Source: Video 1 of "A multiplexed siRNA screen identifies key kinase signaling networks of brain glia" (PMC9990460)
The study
The authors knock down 623 kinases in cultured mouse mixed glial cells (MGCs: mainly astrocytes, with microglia and oligodendrocytes, from 3-day-old mouse brains) and measure inflammatory activation, death, migration and phagocytosis. Selected kinases are then followed up with inhibitors or knockout mice.

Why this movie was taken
It is part of the follow-up on Pdk2 (pyruvate dehydrogenase kinase isoform 2), a metabolic kinase. Three panels, labelled in the frames: left, control MGCs; middle, MGCs with the Pdk2 inhibitor AZD7545 (1 µM); right, MGCs from Pdk2 knockout mice. A wound was made in each culture with a WoundMaker tool; the cell-free band runs horizontally between upper and lower cell layers. In the methods, cells get mitomycin C beforehand to inhibit proliferation. The related text mentions LPS priming, but the caption does not. Greyscale IncuCyte ZOOM images; no fluorescent marker is described. One image every 2 h for 48 h; no clock or scale bar is visible in the frames supplied.

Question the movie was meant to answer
How do the cells beside the wound behave over 48 h, and does this differ among the three conditions?

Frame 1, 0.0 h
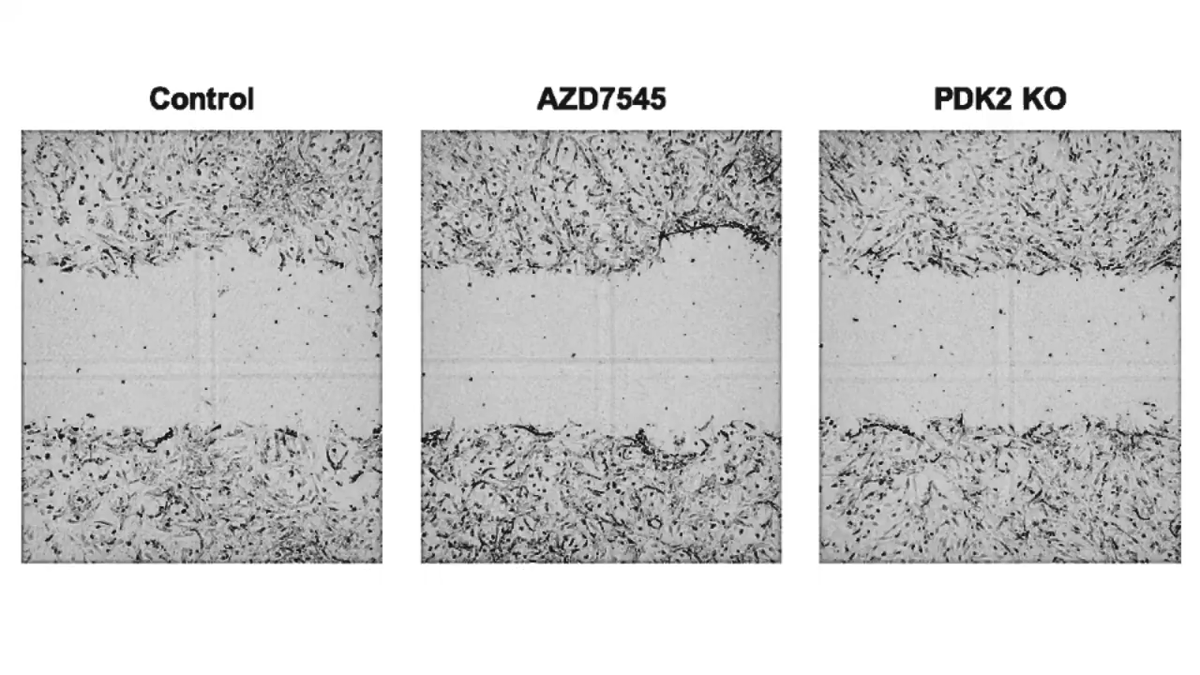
These are mixed glia. Astrocytes normally spread into a flat, adherent layer, while smaller microglia and oligodendrocyte-lineage cells sit on or among them. Without a marker, the dark rounded and spindle-shaped bodies probably include several types, and thin, flat astrocytes may give little contrast. In other scratch studies, astrocytes polarise toward free space and extend long processes, while microglia crawl in individually. Mitomycin C should limit division, so refilling would depend mainly on spreading and migration.

Pdk2 phosphorylates and inhibits pyruvate dehydrogenase, restraining pyruvate entry into mitochondrial oxidation and favouring lactate production. AZD7545 or Pdk2 loss should lift that brake, and the experiment asks whether this changes how glia move into a wound. The inhibitor acts acutely and may hit related Pdks, whereas knockout cells may have adapted over the long term.

The cells have just been injured, and all three cultures keep dense layers on both sides of a nearly empty band, with no organised advance yet. Scattered dark specks inside could be stranded cells or debris. Dense rims along parts of the margins suggest tissue pushed up or folded by the tool. The wounds are not equal: the knockout's gap starts about a tenth narrower than the other two, and in the AZD7545 culture one stretch of the upper margin is set back behind a dense rim, so its gap starts locally wider. Both matter when comparing closure later.

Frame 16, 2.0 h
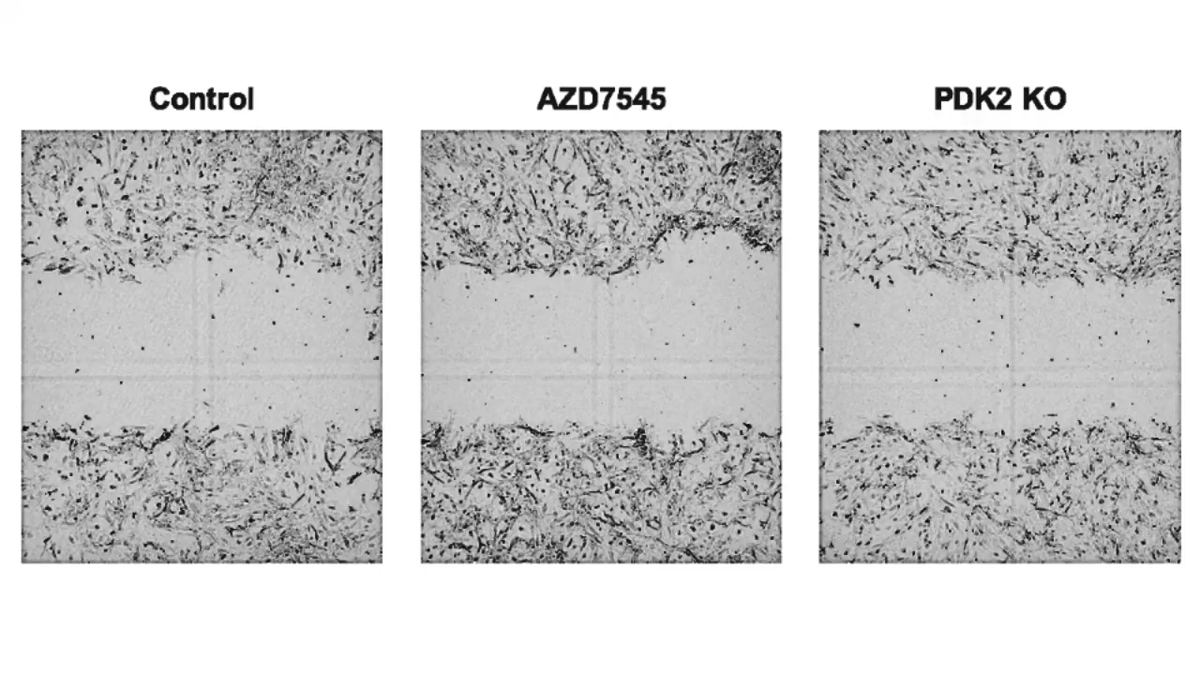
The glia at the wound margins are relaxing and beginning to reorganise, but they have barely entered the gap. The folded rims are loosening in all three cultures: the dark cord along the set-back upper margin of the AZD7545 culture has broken into a looser, granular band, and the knockout's lower rim has separated into individual cells. This fits a mechanical fold settling as cells re-adhere and respread, and it supports the earlier reading of tissue pushed up by the tool, although some crushed cells may also have washed away.

The margins advance by about a cell length at most, and part of that in the knockout is a small shift of the whole field. Such a lag is common in scratch assays, where cells first rebuild adhesions and polarise their cytoskeleton. Many specks inside the gap keep their positions, so they are more likely debris or stuck, rounded cells than crawling microglia. No effect of Pdk2 loss or inhibition is evident yet.

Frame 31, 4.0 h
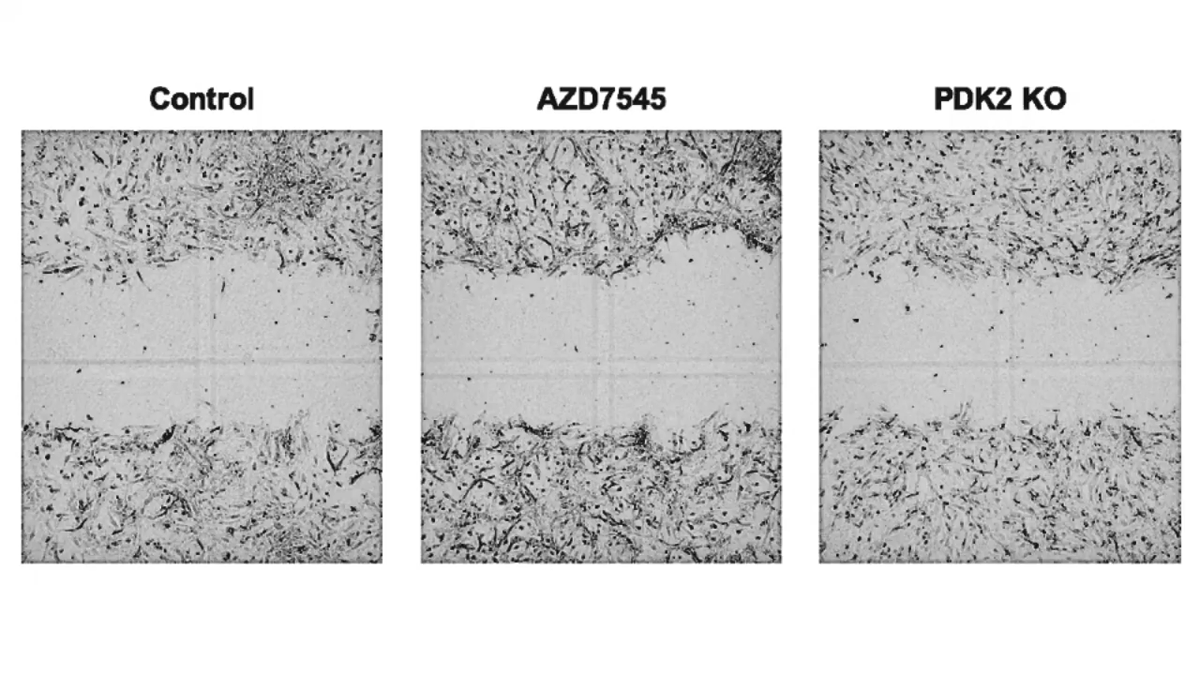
The marginal glia are shifting from settling to polarised migration, sending elongated bodies and processes toward the free space. It is clearest in the knockout: spindle cells on the lower margin now stand up in small tufts pointing into the gap, while upper-margin cells line up obliquely and in one stretch reach about a cell length further in, even though the whole field has shifted the opposite way. Control margins also gain elongated cells directed inward. Loss of contact on one side probably activates Cdc42 at the free edge and brings the centrosome round toward the wound, as in other astrocyte scratch assays (PMC5869003).

The AZD7545 culture sends out short projections along its lower margin, but its set-back rim stays compact and granular, perhaps because crowded or damaged cells there cannot respread.

Most gap specks remain fixed. One darker body now lies ahead of the knockout's upper margin, either a migrating cell, possibly microglial, or one that drifted and settled. All three gaps have narrowed by a similar few percent, so no condition leads yet.

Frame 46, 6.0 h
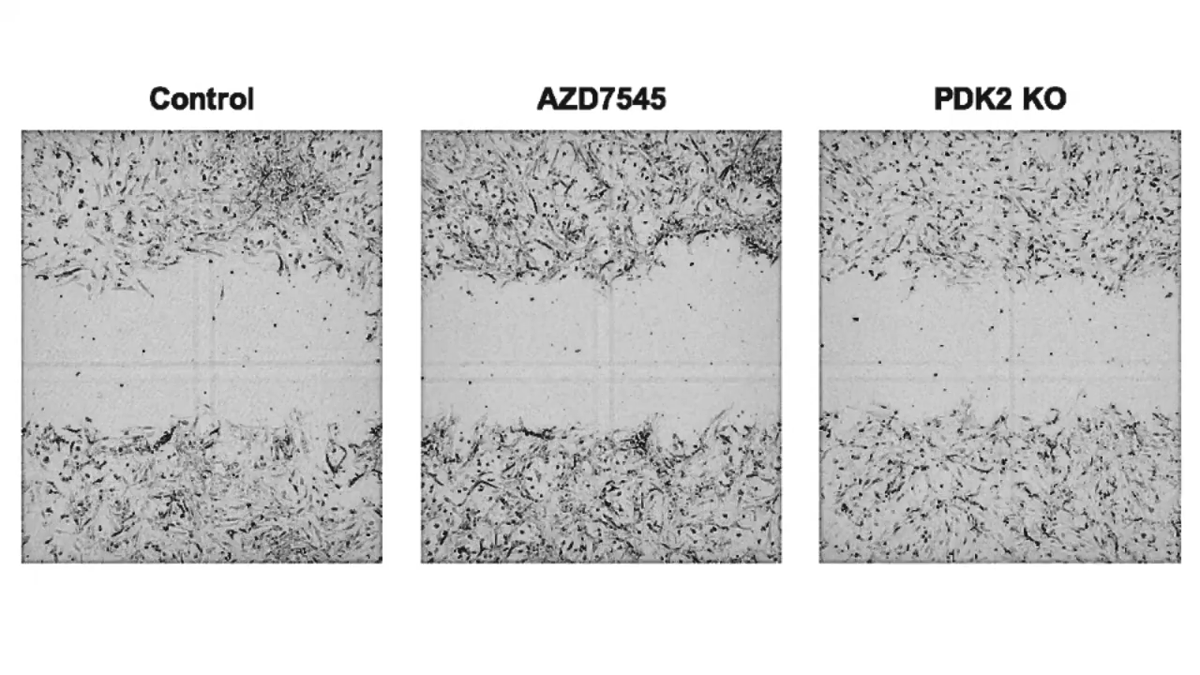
Glia along the margins are now extending processes, but the sheets behind them have hardly followed, so this still looks like the polarising phase rather than bulk closure. In the AZD7545 culture, one lower-margin cell or bundle lengthens obliquely into the gap, more than the field's slight opposite shift would explain. Much of the upper margin's apparent gain there comes from that same shift. Control cells advance modestly along part of their upper margin, and knockout cells keep sending fine tufts from the lower one. Microtubules and actin probably support these extensions before cell bodies move.

The set-back AZD7545 rim grows patchier but barely advances, consistent with local crowding or damage rather than a whole-culture drug effect.

The dark body ahead of the knockout's upper margin is no longer there, so it had crawled or drifted away. An elongated body in the AZD7545 gap turns almost in place, suggesting a live or loosely attached cell. The three conditions do not yet separate clearly.

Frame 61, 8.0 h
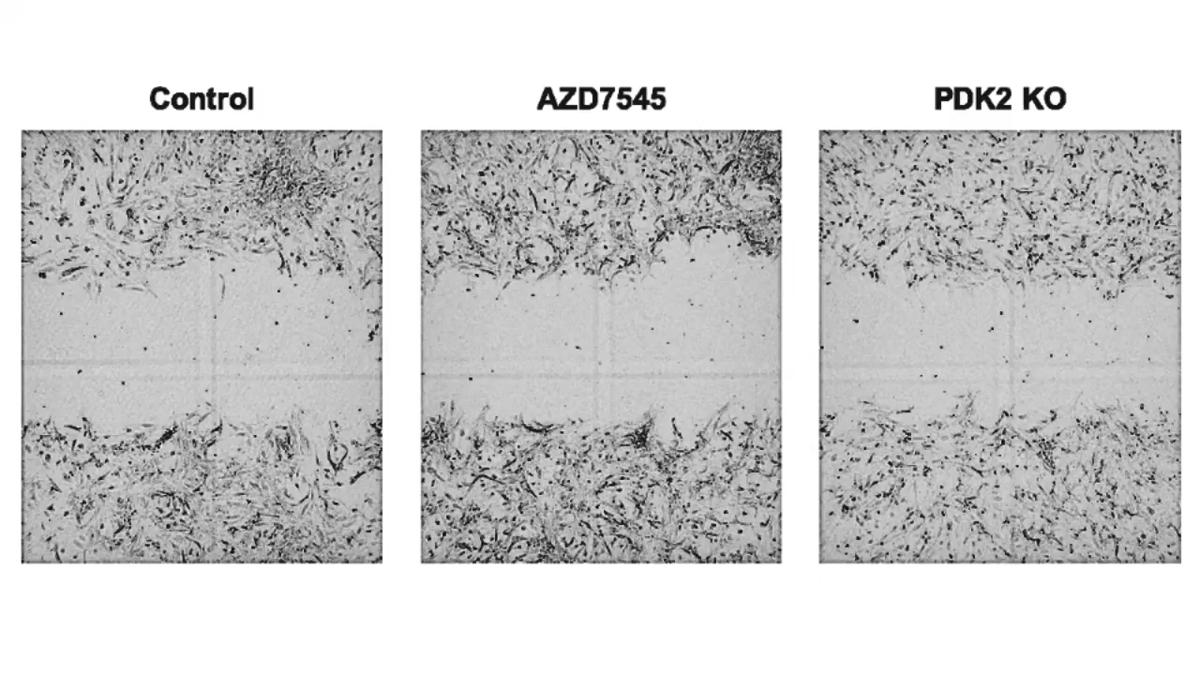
Individual glia at the margins are entering the free space ahead of their neighbours, while the sheets behind them barely advance. The change is clearest in the AZD7545 culture: a slender spindle cell now reaches obliquely from the upper margin into the gap, against a slight opposite shift of the field. A dark, elongated body has also appeared in the notch of the lower margin. The long oblique cell or bundle beside it has made no net gain, so protrusions extend and pause rather than grow steadily, perhaps until new adhesions can bear traction.

At the corner of the set-back rim, branched processes reach out, although the rest stays compact. Knockout glia send a somewhat taller tuft from the lower margin, and control glia show a few more inward-pointing spindles.

Dark clusters thicken within the lower layers, in places at the AZD7545 margin and just behind the knockout's, probably cells converging or piling up; mitomycin makes division less likely. Advance remains similar across conditions, giving no clear Pdk2 effect.

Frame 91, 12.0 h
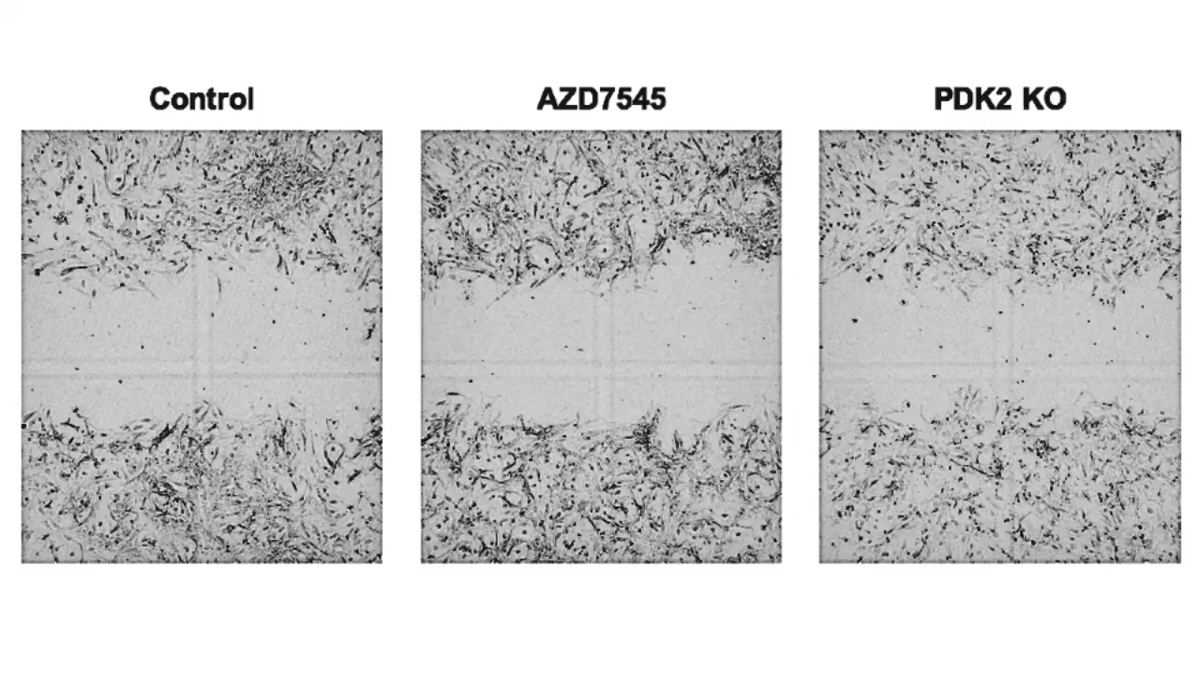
Leading glia are elongating and steering along the wound edge, while the layers behind follow slowly. In the AZD7545 culture, long spindle cells now lie obliquely across the upper margin with thin tips in the gap. At the lower margin, the oblique cell or bundle has given way to arched processes that bend sideways along the edge. Such turning suggests that protrusions are still exploring there. At the end of that margin farthest from the bay, however, a few dark spindle cells already lie free ahead of the layer, so some bodies have followed. The dark body in the notch is no longer separate from the layer, so it probably rejoined it, though detachment is possible.

The set-back rim sends short extensions into its bay and cells are filling it from both flanks, favouring slow recovery from crowding over permanent damage. A dark arc still lines its deepest part.

Knockout tufts reach slightly further from the lower margin, and more upper-margin cells point inward. The dark cluster behind the lower edge has loosened, consistent with temporary crowding. Control cells creep in along both edges. Each gap has narrowed by roughly a tenth since wounding, so the knockout does not lead; its gap is narrower mainly because it began so.

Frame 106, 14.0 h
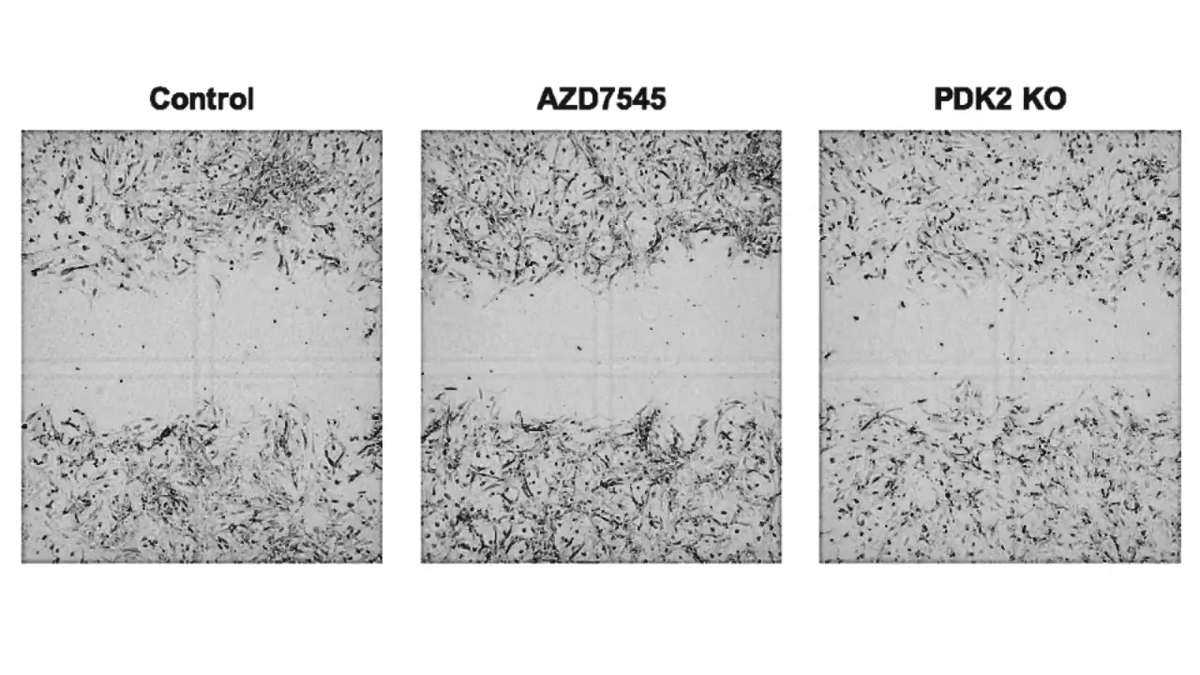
Marginal glia are beginning to follow their processes, and the clearest gain is along the lower margins of the knockout and AZD7545 cultures, which move in by up to about half a cell length in two hours. In the knockout this happens along several stretches beside the pale tuft. In the AZD7545 culture it is strongest at the end away from the bay, where spindle cells already lay free. Groups of cells probably advance together where bodies have caught up with earlier protrusions.

The dense AZD7545 tuft beside the lower notch broadens and darkens without reaching further, and cells lining the notch point inward. The arched process further along darkens, perhaps as cytoplasm moves into it. The oblique spindle on the upper margin barely gains, consistent with pausing. The bay under the set-back rim keeps filling from its flanks.

Behind the margin, spindle cells keep curving around pale areas with a single central dot. These are probably large, flat astrocytes with visible nuclei, so low-contrast lamellae could extend beyond the dark front.

Control margins gain a little less. All gaps remain open, and two hours is too short for this difference to mean much.

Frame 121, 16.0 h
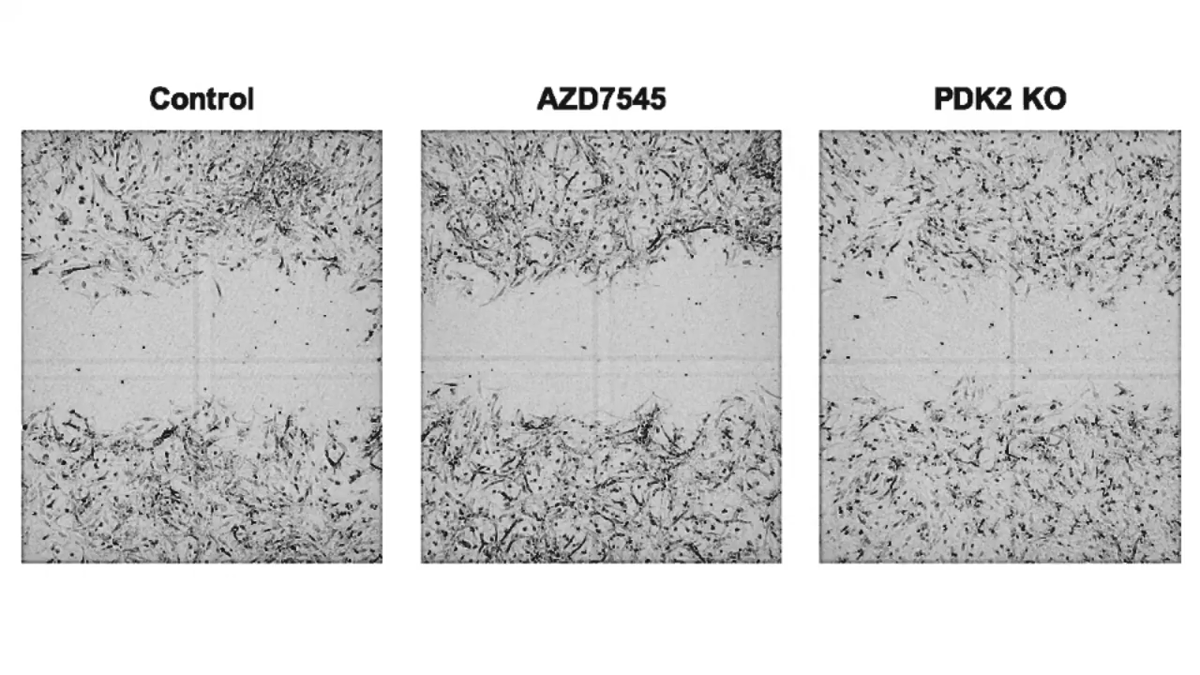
The glia are rearranging within their margins while all three wounds go on narrowing slowly. The clearest rearrangement is in the knockout. Its long, dark bundle at the lower margin has broken into shorter spindle cells, and dark cells now crowd more evenly behind the upper edge. Cells are probably separating and redistributing as they migrate, although sharper contrast may exaggerate this. The tuft at the lower margin stays put, while a group further along reaches slightly further inward.

In the knockout gap, a compact dark body has become elongated and moved back toward the upper layer while neighbouring specks hold position. It is probably a crawling cell, possibly microglial, though a loosely attached cell could drift.

At the set-back AZD7545 margin, the dark arc lining the deepest part of the bay now joins dark cells on one flank into a longer curve. Cell alignment, perhaps with tension, could hold that part of the edge while its flanks fill in. The tuft beside the lower notch has narrowed without advancing further.

Control cells advance as much as the others in this interval. Every gap has now lost roughly a sixth of its starting width, and no condition clearly leads.

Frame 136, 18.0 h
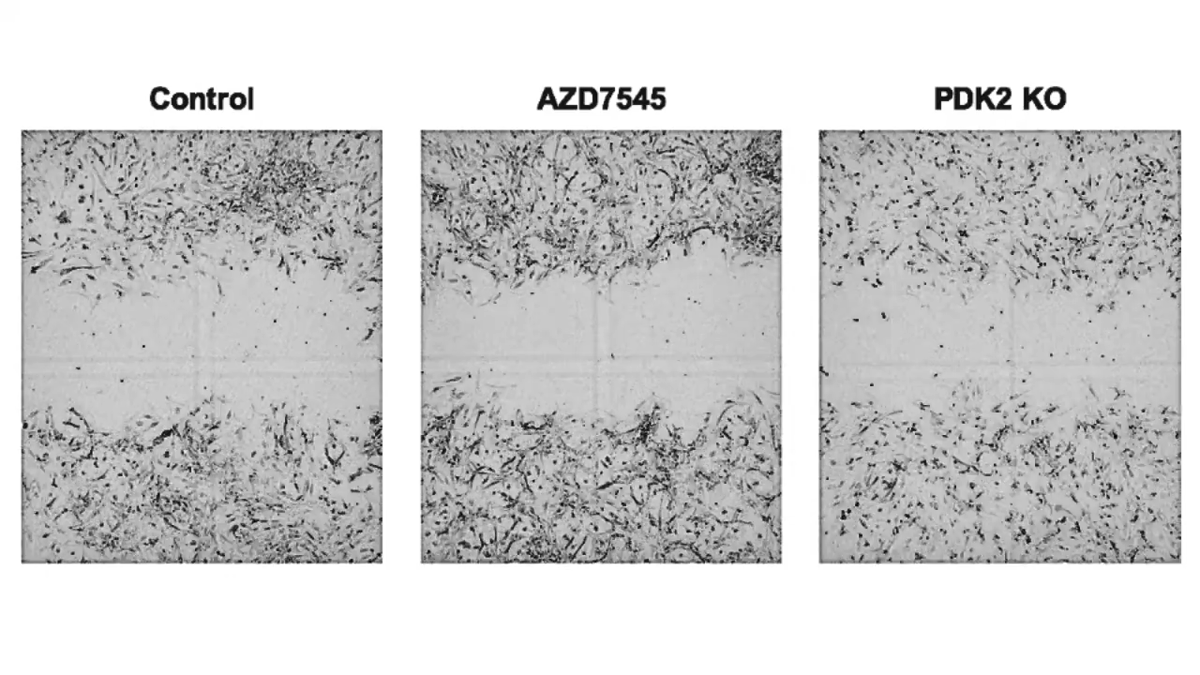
The knockout glia are loosening within their layer more than advancing: the dark cells crowded behind the upper margin have spaced out, leaving shorter, separate spindles, while the wound edge barely moves. Their lower tuft stays put, and the curved bundle behind it changes shape. Cells probably crawl past one another without a shared direction.

In the knockout gap, the elongated body that had approached the upper layer is gone from that spot. A compact one now lies further into the gap, beyond the slight field shift, while neighbouring specks hold position. If it is the same cell, it has reversed and rounded up, fitting exploratory, possibly microglial crawling better than uniform drift. Near the far side of the gap, a few other bodies also change position.

The longer AZD7545 curve has come apart along its flank, where separate cells now line the edge, but the dark arc at the deepest part of the bay remains. Whatever holds that part in place, alignment, tension or damaged substrate, is local. The tuft beside the lower notch grows denser without advancing. Control margins change little, and no condition leads in closure.

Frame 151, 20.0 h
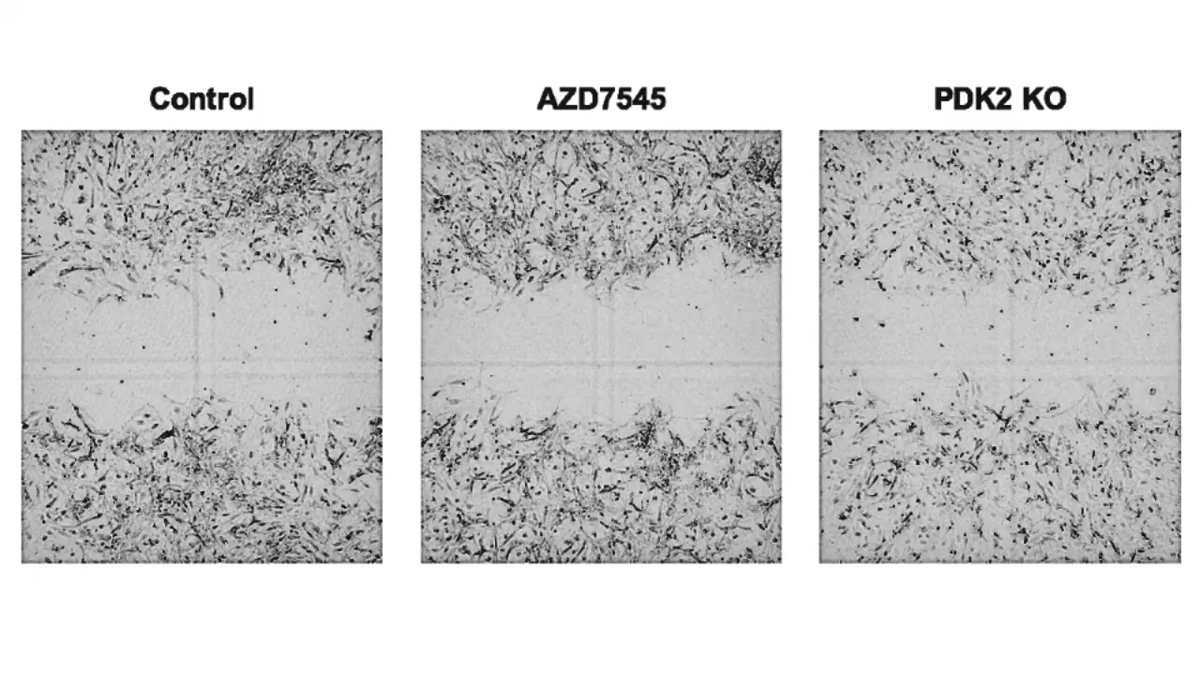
The knockout glia are converging at one place on their lower margin. The tuft now carries darker, longer spindles, a branched dark cluster has gathered at the edge beside it, and thin processes reach inward further along. Most gap specks hold nearly still, so this is local cell movement and not field drift. The front as a whole gains almost nothing, so cells are probably gathering sideways as much as moving into the wound. A small dark group just ahead of the upper layer has become smaller and paler; its cells could have spread, dispersed or detached.

In the AZD7545 culture, a dark arc still lines the deepest part of the bay, while separate cells along both flanks point into it and leave it narrower. Some of that culture's upper-edge gain is field shift, and its lower tuft becomes less compact without advancing.

Control cells move slightly inward on both sides. Since wounding, each culture has closed roughly a sixth to a fifth of its gap, so the knockout's local activity is not a lead.

